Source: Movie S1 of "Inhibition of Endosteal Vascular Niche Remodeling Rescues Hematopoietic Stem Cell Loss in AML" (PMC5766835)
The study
The authors use microscopy in living, anaesthetised mice to follow how acute myeloid leukemia (AML) affects bone marrow blood vessels, other supporting cells and healthy blood stem cells. The AML is a mouse model driven by the MLL-AF9 oncogene; leukemia cells are injected into a tail vein of mice that were not irradiated for that transplant.

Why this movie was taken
It compares vessels over time in the skull (calvarium) bone marrow of Flk1-GFP mice, in which endothelial cells, the cells lining blood vessels, express GFP. Left panel: control mouse. Right panel: leukemic mouse at a late stage of disease. The display is inverted, so GFP is black and areas without GFP are white; leukemia cells are not displayed. Each frame is a maximum projection of a 3D stack, taken every 90 s for about 90 min; the printed clock runs from 0 to 88 min. Red arrowheads were added by the authors to mark places of interest. No scale bar is visible in the frames supplied.

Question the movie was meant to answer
Does the outline of the vessel lining change over about 90 min, and does its behaviour differ between control and leukemic mice?

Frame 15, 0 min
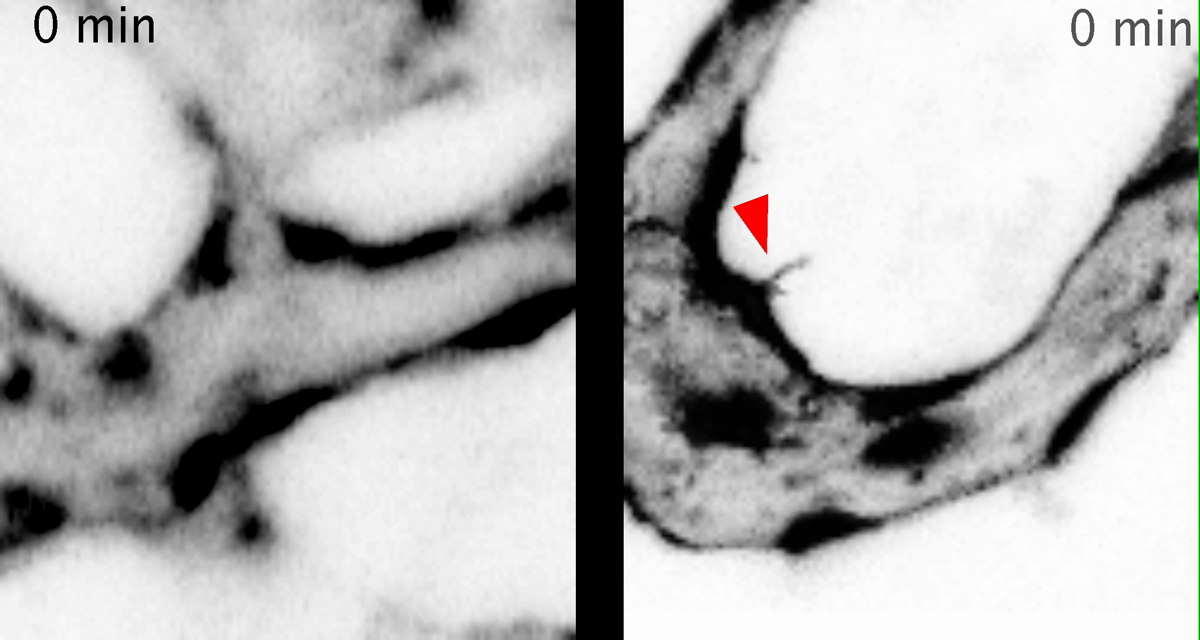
The vessels here are probably marrow sinusoids, wide, thin-walled channels that carry blood through the skull marrow and let blood cells pass into the circulation. Their lining is a single layer of flattened endothelial cells, marked by GFP expressed from Flk1 (VEGFR2), the main VEGF receptor. GFP is densest where the cells are thick, probably around their nuclei, and fainter across the lumen, where the projection stacks the thin upper and lower walls. The GFP-free areas are tissue outside the vessels, either marrow packed with unlabelled blood cells or bone; in the leukemic mouse they may hold AML cells, which are not displayed.

Activated endothelial cells extend actin-driven filopodia to sense growth factors and matrix. Long filopodia mark sprouting tip cells, but short ones also occur in established vessels of the young mouse retina (PMC3480364), so number, length and turnover matter more than mere presence. The movie tests whether AML shifts the lining toward such activity.

At the start, the control cells form mostly smooth walls; only a blunt, blurred side stub, probably a branch or cell partly outside the stack, leaves the lower wall. In the leukemic mouse, an endothelial cell at the arrowhead already sends a thin, forked process outward into the tissue, a smaller spike projects farther up the same wall, and a faint tuft stands on the opposite, outer wall. These resemble filopodia, but one time point cannot show whether they are moving or stable, or whether leukemia caused them.

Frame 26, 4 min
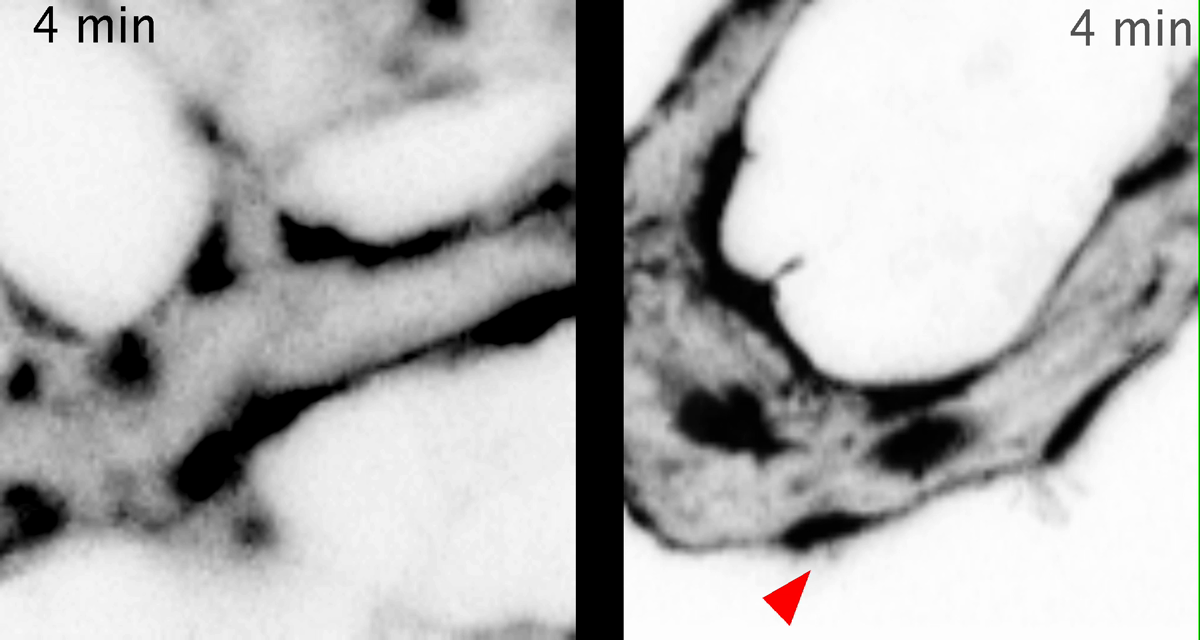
The leukemic vessel's lining is remodelling its protrusions within minutes. At the inner wall, the endothelial cell loses the shorter prong of its forked process by 4 min, while the longer prong remains but looks shorter and blunter; the small spike farther up that wall broadens at its base. On the outer wall, the faint tuft first spreads into a rounded, pale flap at 1-3 min, then breaks up into finger-like processes by 4 min. At the new arrowhead, another thick endothelial cell shows faint, short projections into the tissue where its edge was smoother.

This turnover strengthens the protrusion reading: filopodia typically grow by actin assembly at their tips and withdraw when disassembly and rearward flow win, and a flap that gives way to fingers suggests a thin sheet retracting between stiffer bundles. Loss at one site and gain at others is hard to explain by uniform dimming, though a small focal shift could alter individual thin processes.

The control endothelium stays essentially smooth, with no comparable protrusions. What drives the leukemic lining, perhaps VEGF, hypoxia or inflammatory signals, is not shown.

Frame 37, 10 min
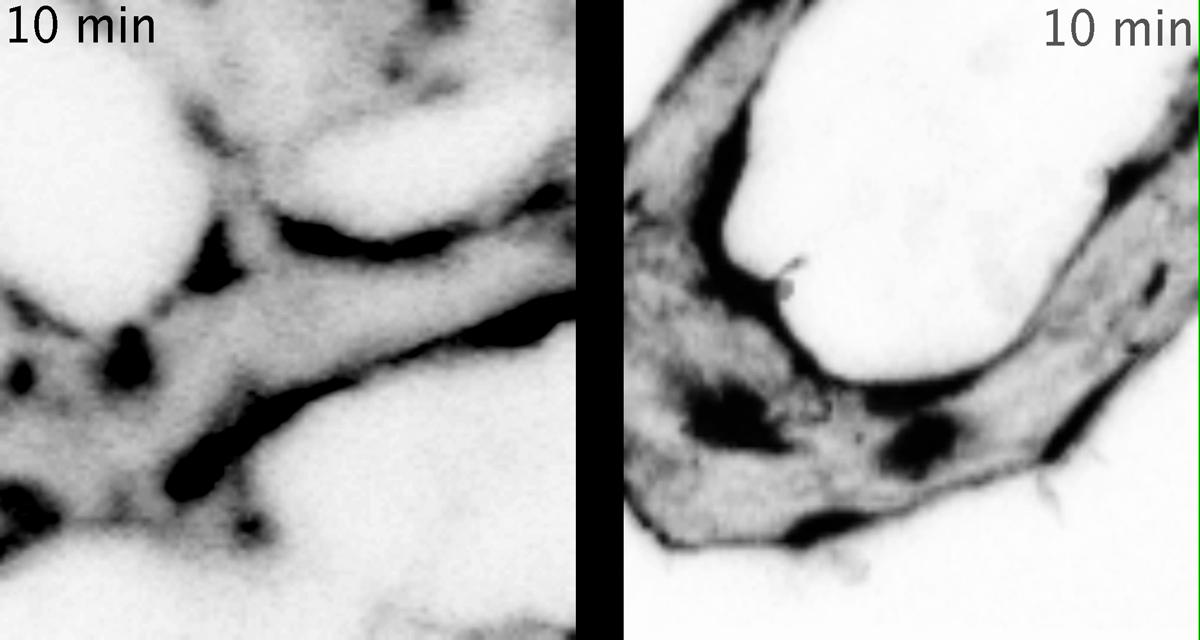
The leukemic endothelium is now making broad protrusions as well as thin ones. On the inner wall, beside the base of the surviving prong, the endothelial cell pushes out a rounded lobe that is absent at 4 min, small at 6 min and fuller at 10 min. Its weaker GFP signal suggests a thin layer of cytoplasm. It could be a small lamellipodium, spread by branched actin, or a bleb, where pressure lifts membrane off the cortex. Blebs in other cells usually swell and retract within a minute or two, so growth over several minutes slightly favours the lamellipodium.

On the outer wall, the faint projections marked at 4 min have become a wider, pale flap. Farther along, the tuft has thinned to mainly one slender process. The small inner-wall spike shrinks at 6-7 min and is gone by 9 min, while the long prong persists, so protrusions differ in lifetime along one wall.

A cell body also changes: farther round the inner border, a thick endothelial cell that lay stretched along the vessel has been shortening and thickening. This could be contraction or a turning of the cell in depth.

The vessel's overall course holds, so remodelling is local. The control walls still form no comparable protrusions.

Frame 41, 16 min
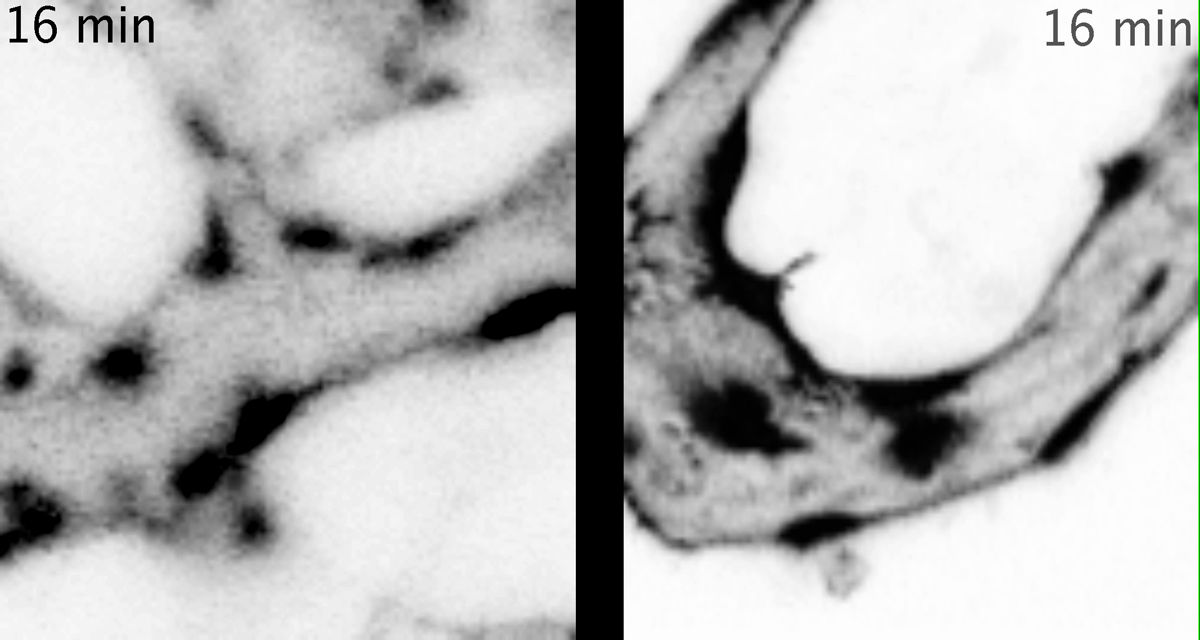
The leukemic endothelium withdraws some protrusions while enlarging another. On the inner wall, the rounded lobe is still full at 12 min, thins at 13 min and is gone by 16 min, leaving the long prong and a short spike at its base. Lasting several minutes, the lobe fits a transient lamellipodium or ruffle better than a typical bleb. On the outer wall, the slender process shortens after 12 min and is barely detectable by 16 min, whereas the pale flap grows outward into a rounded lobe with a denser rim, joined to the wall by what looks like a narrow neck. The rim may be a folded membrane edge; shedding of a fragment is possible, but no separation is clear.

These opposite outcomes suggest that each site controls its own actin assembly and withdrawal.

Farther round the inner border, the shortening cell body is nearly round by 13-16 min and bulges into the tissue, so here shape change reaches the thick part of a cell and not only its fine edges.

The control lining extends no comparable processes. Its GFP-dense walls appear to thin and split on both sides at around 13 min, more likely from a focal shift than from cells parting.

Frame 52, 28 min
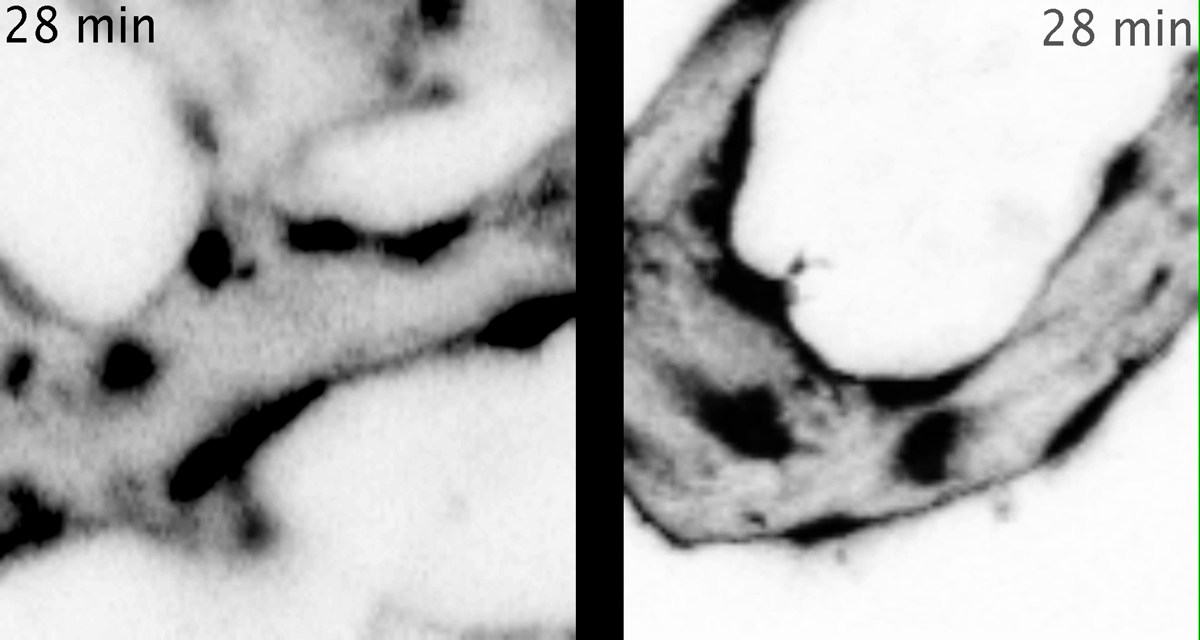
The leukemic endothelium withdraws its largest protrusion and starts another at a new site. On the outer wall, the lobe collapses quickly, narrowing to a thin process by 19 min, then dwindles to a short remnant by 28 min. This favours a folded membrane sheet losing its actin support and being drawn back. Loss of a fragment cannot be excluded, since marrow endothelium in AML-burdened mice can bud off vesicles about 3 µm wide (PMC11496675), but no separated piece is seen here. Farther along that wall, at the 24 min arrowhead, a faint projection emerges at about 25 min and has a small swollen tip by 28 min; its link to the wall is barely resolved.

On the inner wall, the long prong holds until 21 min, then draws back into a dense knob on a narrow stalk by 22-24 min. A faint process leaves the knob from 25 min, joined by an upward side branch by 28 min. The withdrawn cytoplasm thus probably stays as a reserve from which the site rebuilds actin.

Farther round the inner border, the rounded cell body begins to lengthen along the wall again, so its rounding was reversible.

The control endothelium extends no comparable processes. Its cells all look denser at once at 28 min, and the split walls look more continuous, supporting a focal shift; a small knob beside one cell may have the same cause.

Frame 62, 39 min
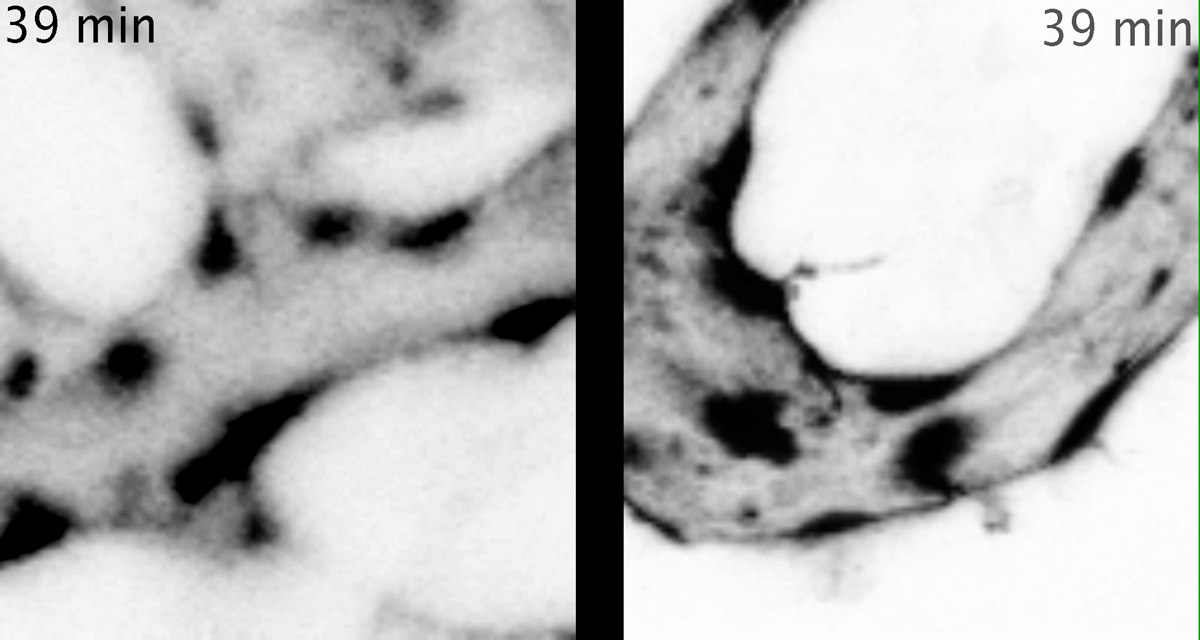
The leukemic endothelium now rebuilds protrusions at sites that had withdrawn them. On the inner wall, the process leaving the dense knob lengthens from about 28 min to near its full reach by 36 min, becoming roughly as long as a thick endothelial cell body. The upward side branch is clearest at 33-36 min and almost gone by 39 min, so one of two competing processes survives. Gradual growth of so thin a process fits a filopodium extended by bundled actin, and supports the idea that this site stays primed.

On the outer wall, the swollen-tipped projection goes through a full cycle. It spreads into a rounded lobe by 30-31 min, breaks up at its edge by 33 min and contracts to a stalk with a dense tip by 34 min. Fine strands then spray out at 36-37 min, some with no resolved link to the wall, before the projection is compact and dense again at 39 min. The remnant of the collapsed lobe spreads again into a pale flap from 37 min. At the 30 min arrowhead, fine spikes emerge from a previously smooth cell by 31-33 min and persist faintly.

The control endothelium extends no comparable processes. Its upper wall cells blur and separate by 34 min while the small knob fades, again more likely focal drift than remodelling.

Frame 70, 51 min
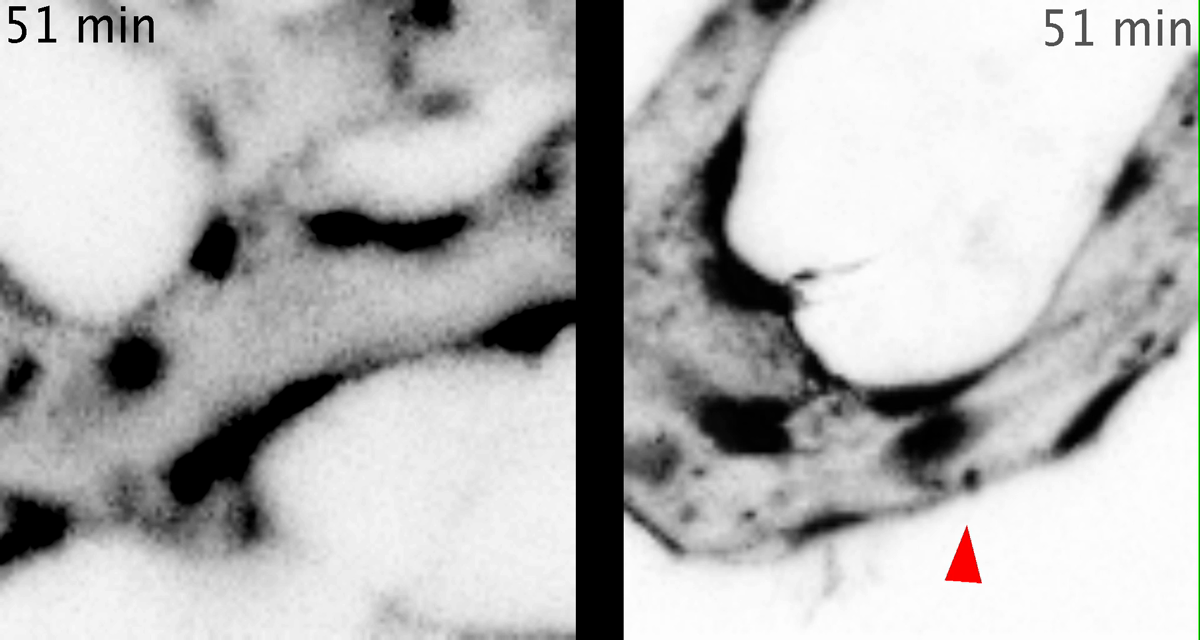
The leukemic endothelium now mostly withdraws protrusions along its outer wall. The swollen-tipped projection is compact at 40 min, draws closer to the wall through 43-48 min, and by 51 min leaves a dense, rounded spot on the lining at the new arrowhead. This weakens the idea that its tip was being shed. More likely the tether shortened by actin disassembly and rearward flow, returning the tip's cytoplasm to the cell.

Nearby, the pale flap shrinks from about 43 min and gives way to fine, branching strands by 46-51 min. A lamellipodium-like sheet may be retracting between filopodia or adhesive strands that hold on longer. The spikes farther along the wall are hardly detectable by 48 min.

The wall itself starts to move. Beyond the flap, at the bend of the vessel, the outer lining thins and by 49-51 min begins to bow outward into the tissue.

On the inner wall, the slender process keeps most of its length but tilts, and a second fine process starts just beside the knob at 49-51 min, where the earlier lobe had been.

The control endothelium still extends no comparable processes; its upper wall cells merge into one sharp band by 51 min and a further cell appears along that wall, probably as the imaged depth shifts.

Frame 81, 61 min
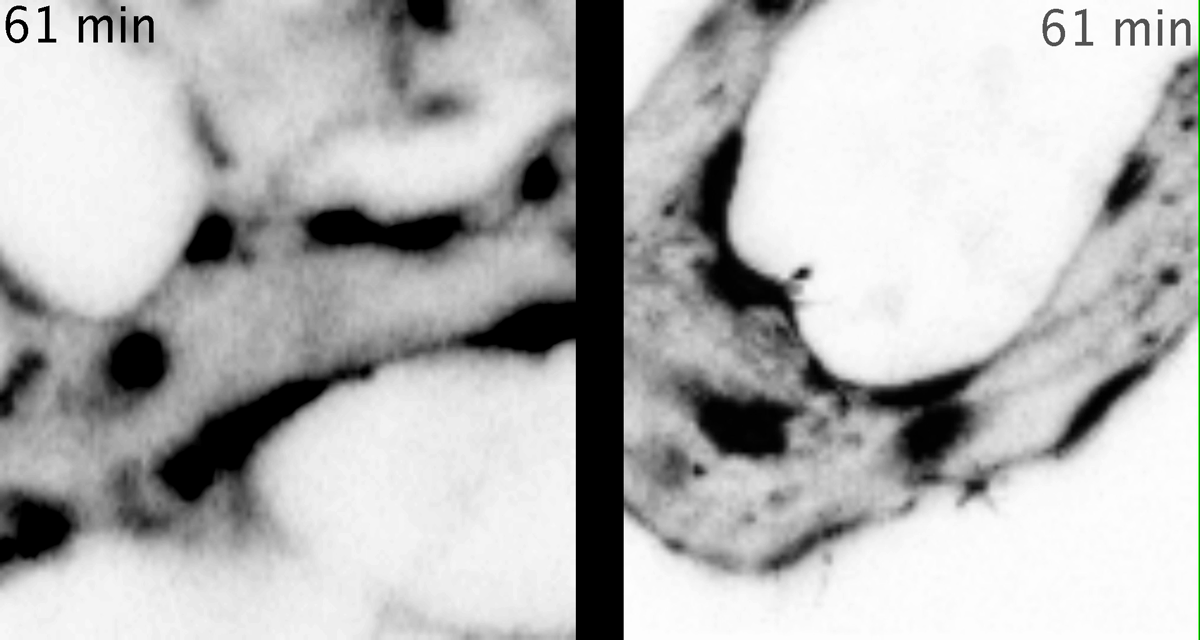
The leukemic outer wall is now changing shape as well as its fine processes. At the bend, its thinned lining bows outward steadily from about 51 min, while the stretch nearer the star-shaped tuft moves slightly inward, and the thick endothelial cell body between them lengthens toward the bulge. Because neighbouring borders hold, this looks like local deformation with a cell sliding along the wall, perhaps from lumen pressure on a thin lining or from cell migration; a tilt in depth could contribute.

At the site marked at 51 min, the dense spot flattens into the lining by 52 min. A single thin spike follows by 54 min, and a star-shaped tuft stands there from 57 to 61 min. Regrowth within minutes of withdrawal supports the idea that some sites stay primed, perhaps through lasting adhesions or actin-nucleating proteins. Nearby, long strands persist to 54 min, a pale flap fills in around 55-58 min, and forked strands are left at 60 min. Sheets and fingers thus alternate here, probably as actin shifts between branched networks and bundles.

On the inner wall, the slender process shortens from 52 min and is gone by 58 min, while the knob at its base grows denser, as if taking back its cytoplasm. The second fine process beside it stays extended.

The control endothelium still extends no comparable processes; the stub under its lower wall begins to blur away, consistent with drift in depth.

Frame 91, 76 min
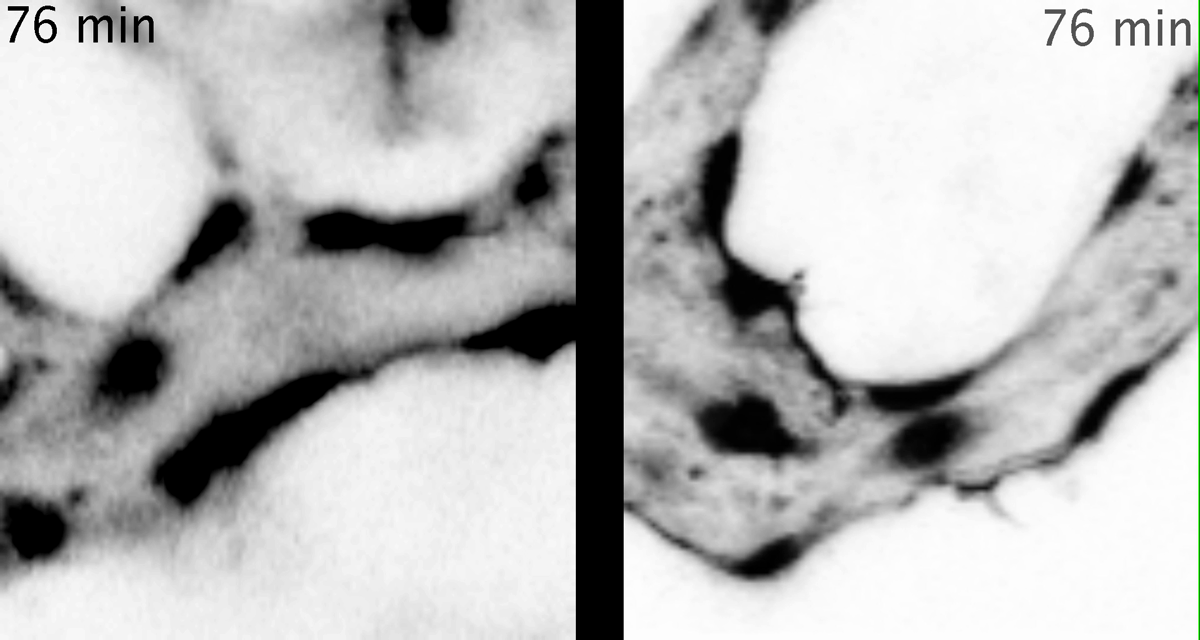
The leukemic outer wall keeps reshaping while its protrusions narrow to one main process. The bulge at the bend deepens, and the thick endothelial cell body that lay beside the pale flap now sits within it, slid along the wall by about its own length since 58 min. The lining at the bulge becomes dense again as the cell body arrives. This resembles a cell migrating along, or being carried with, the displaced wall; one cell leaving the imaged depth as another enters is less likely because intermediate positions are seen.

The strands at the old flap site are lost by 69 min as this cell moves away. The star-shaped tuft loses most of its spikes by 64 min, then one slender process lengthens sharply between 64 and 67 min and holds, slightly shorter and faint-tipped, to 76 min. Probably most filopodia disassembled while actin growth continued in one. A faint GFP spot lies off the wall beyond it without a resolved link, either a process tip or a shed fragment.

On the inner wall, the dense knob shrinks from about 64 min, leaving short, fine spikes by 69-76 min; the second process fades by 63 min and is faintly back by 72 min. Just beyond, the endothelial border sharpens into a thin, dense line with a hooked end, a cell margin folding or drawing in, or one revealed by a focal shift.

The control endothelium still extends no comparable processes. One upper-wall cell gradually looks elongated and the stub under the lower wall disappears, more likely drift in depth than remodelling.

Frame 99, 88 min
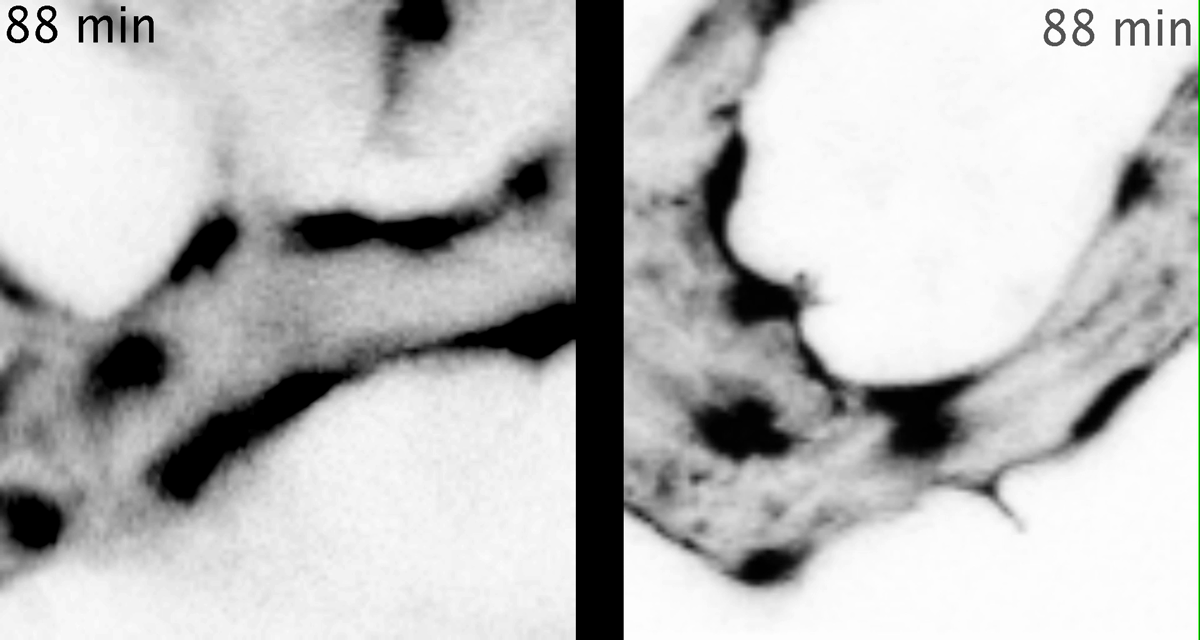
The leukemic endothelium stays active to the end, with protrusions concentrated at two persistent sites. On the outer wall, the slender process stretches out thinly and curves at 78-79 min, becomes short and faint from about 82 to 87 min, then is long and dense, with a broad triangular base, at 88 min. Rapid actin-driven regrowth is possible. However, two dense cell bodies at the inner wall also seem to merge in that last step, so a focal shift probably contributes. On the inner wall, short fine spikes persist where the long prong began, the second process beside them lengthens again at 78 min, and a small pale flap forms around its base at 81-88 min, supporting a site primed for repeated actin assembly. The hooked border loses its sharp line by 88 min, which weakens the case for lasting folding.

The bulge in the outer wall almost stops growing and does not relax, with the thick cell body lodged at its point. It thus outlasts every protrusion near it, a slower and more stable change than the cycling of fine processes.

The control endothelium still extends no comparable processes; its cells change slightly in outline, within focal drift.

Over about 90 min, the leukemic lining thus repeatedly builds and withdraws protrusions and one stretch of wall is displaced, while the vessel's general path remains. This fits activated endothelium, but one field per condition cannot establish that AML causes it, or whether it leads to sprouting, leakage or vessel loss.

